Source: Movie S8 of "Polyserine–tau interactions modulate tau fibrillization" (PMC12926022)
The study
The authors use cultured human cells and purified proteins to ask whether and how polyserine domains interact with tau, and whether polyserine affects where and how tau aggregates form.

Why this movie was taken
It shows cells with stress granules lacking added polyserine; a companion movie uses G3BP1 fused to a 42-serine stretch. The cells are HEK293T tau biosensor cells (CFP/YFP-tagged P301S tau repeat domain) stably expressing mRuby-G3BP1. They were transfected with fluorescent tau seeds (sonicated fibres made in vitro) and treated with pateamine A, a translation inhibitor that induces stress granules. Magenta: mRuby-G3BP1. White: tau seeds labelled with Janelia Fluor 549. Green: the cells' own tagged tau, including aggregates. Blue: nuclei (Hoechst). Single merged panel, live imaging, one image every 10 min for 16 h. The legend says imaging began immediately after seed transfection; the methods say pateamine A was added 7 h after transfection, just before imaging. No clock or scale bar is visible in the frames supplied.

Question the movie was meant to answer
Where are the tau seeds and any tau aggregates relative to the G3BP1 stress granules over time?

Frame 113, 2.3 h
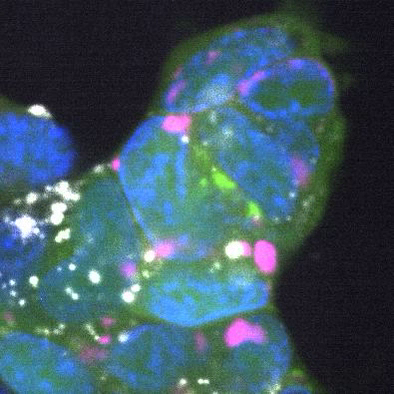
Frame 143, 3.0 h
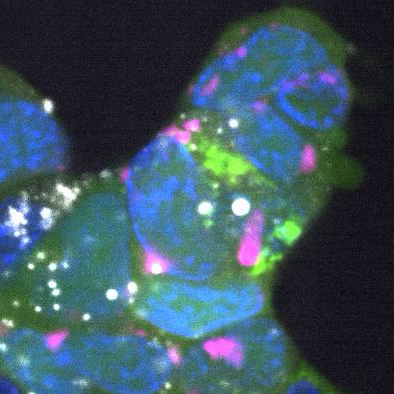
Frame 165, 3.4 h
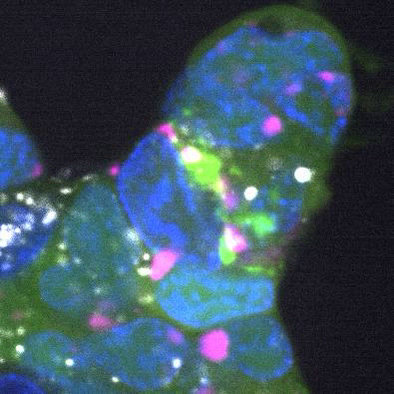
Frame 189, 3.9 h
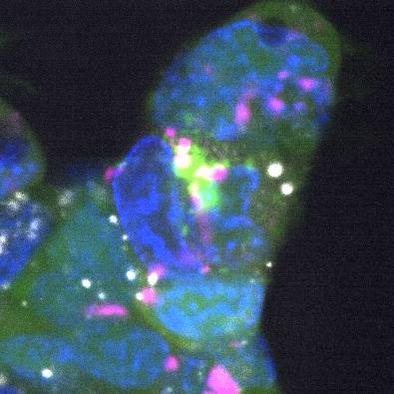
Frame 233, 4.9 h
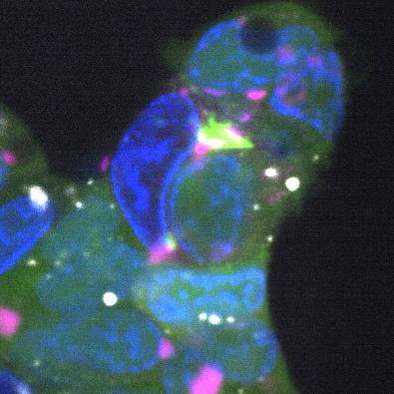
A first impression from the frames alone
Nuclear soluble tau empties as a cytoplasmic deposit forms, with a sharp difference between touching nuclei. Seen: from about 2.3 to 4.9 h the central nucleus goes from reporter-rich to almost pure Hoechst, while the rectangular nucleus and the round nucleus keep diffuse reporter. Bleaching or focus should not spare touching neighbours. Inference: cytoplasmic fibrils act as a sink for a freely exchanging nuclear pool, and the translation block prevents refilling. If so, nuclear reporter level is a per-cell readout of conversion, even when the aggregate is out of plane.

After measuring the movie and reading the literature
Nuclei lose soluble tau as clumps form outside
In nine of nine hand-picked nuclei beside a growing tau clump, dissolved tau inside the nucleus fell, while nearby nuclei without a visible clump lost much less or none; why it falls was not tested.

Tau biosensor cells carry a fluorescent tau fragment that fills cytoplasm and nucleus. The first reader saw one nucleus lose this signal while a tau clump grew beside it. No test of cause was possible here: there is no bleaching-recovery experiment, z-stack, mass balance or unseeded control.

The loss itself is real. In the central S8 nucleus, green above background falls from 139 at 2.2 h to 34 at 5.5 h and stays low. The deposit appears at about 2.0-2.35 h, so the fall begins with or just after it. A touching rectangular nucleus loses about 7% in the same period. Hoechst persists and the outline is continuous, which argues against focus change or a swapped nucleus. The round inner nucleus enters focus only at about 4 h, so that part of the reader's comparison is weaker.

The event repeats. All 9 of 9 scored nuclei beside a deposit fell, across S8, S1, S2, S6 and S7. They were picked by eye, one lacks an earlier reading, and possible exceptions near white bodies in S7 were not scored. Controls were not all flat: one in S1 lost 32% and one in S7 29%, against 73% and about 96% for the aggregate nuclei in those movies.

The likeliest cause is that fibres in the cytoplasm consume a soluble pool shared with the nucleus. Some measurements do not help this view. Coloured aggregate area in S8 shrank while the nucleus emptied, although overlap and compaction confound it. The S8 rim of cytoplasm was usually as bright as the nucleus or brighter. Cytoplasm fell in S7, but in one disc at the cell edge.

The second inference, that blocking translation is what prevents refilling, is not required: 3 of 3 scored S6 nuclei fell in cells given no pateamine A by the Methods. The drug may still deepen the effect.

As a per-cell readout, nuclear signal is promising only over time, because cells start at very different levels. One late S8 nucleus emptied beside small puncta, which hints at aggregate outside the plane but does not show it.

The paper pictures the effect in Fig. S2B-C without describing it in passages found. Aggregates as sinks are established for huntingtin, and nuclear sequestration for TDP-43. What remains new is the time course for tau; a relevant earlier paper could not be opened. This is a reproducible, largely expected consequence of seeded aggregation.

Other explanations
Bleaching or slow turnover: contributes but is too small alone. Controls lost 7-17% in S8, 9-13% in S2, 17-32% in S1 and 29% in S7; they rose in S6. 

Faster reporter degradation in aggregate cells: about 10%; not excluded.

Focus shift or swapped nucleus: about 5%. Against: continuous outline and persistent Hoechst in S8, 9 of 9 repeats. Focus did change for the round nucleus.

Nuclear leakage or dying cells: about 5%. Leakage alone should not lower the cytoplasm, but that rests on one edge disc in S7.

Deposit in a different cell: about 5% in S8, where membranes are unlabelled; lower in S1, S2 and S6.

Selection: nuclei were chosen because they looked emptied or sat by a deposit. S7 has other nuclei near white bodies that keep reporter; I did not score them, and cannot tell seeds from aggregates in the merged colours. They may be counterexamples.

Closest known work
Nearest opened: PMC11330980 (passages read): huntingtin aggregates act as sinks and cytosolic protein falls dramatically in live neurons. Same principle; different protein and compartment, slower.

PMC10023653 (passages read): TDP-43 inclusions sequester and deplete free nuclear TDP-43 in live cells. Same nuclear loss; different protein, driven by overexpressed mutants.

PMC12934672 (passages read): same laboratory and biosensor; cytoplasmic tau aggregates come first, some monomeric tau can enter the nucleus. No depletion course found.

PMC9934293, PMC9894937 and PMC7614924, passages read: seeded tau in cells, no nuclear emptying found. PMC8141031 could not be opened.

Left as new: only the time course of nuclear emptying for tau repeat-domain reporter, tied to deposit onset.

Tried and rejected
Aggregate area as a mass measure: rejected. Its count went from about 3,800 px at 3.3 h down to about 700 px at 5.5-6 h, opposite to the sink prediction while the nucleus emptied; seeds, compaction and white overlap confound it, so mass balance is unproved rather than shown. S8 cytoplasmic rim: rim green 30-56 versus nucleus 34-38, so cytoplasm was as high or higher in 6 of 7 readings; mixed with neighbours and granule signal, not usable, but it does not support equal whole-cell depletion in S8. Round nucleus as before/after control: rejected. Speed with versus without PatA: not comparable.

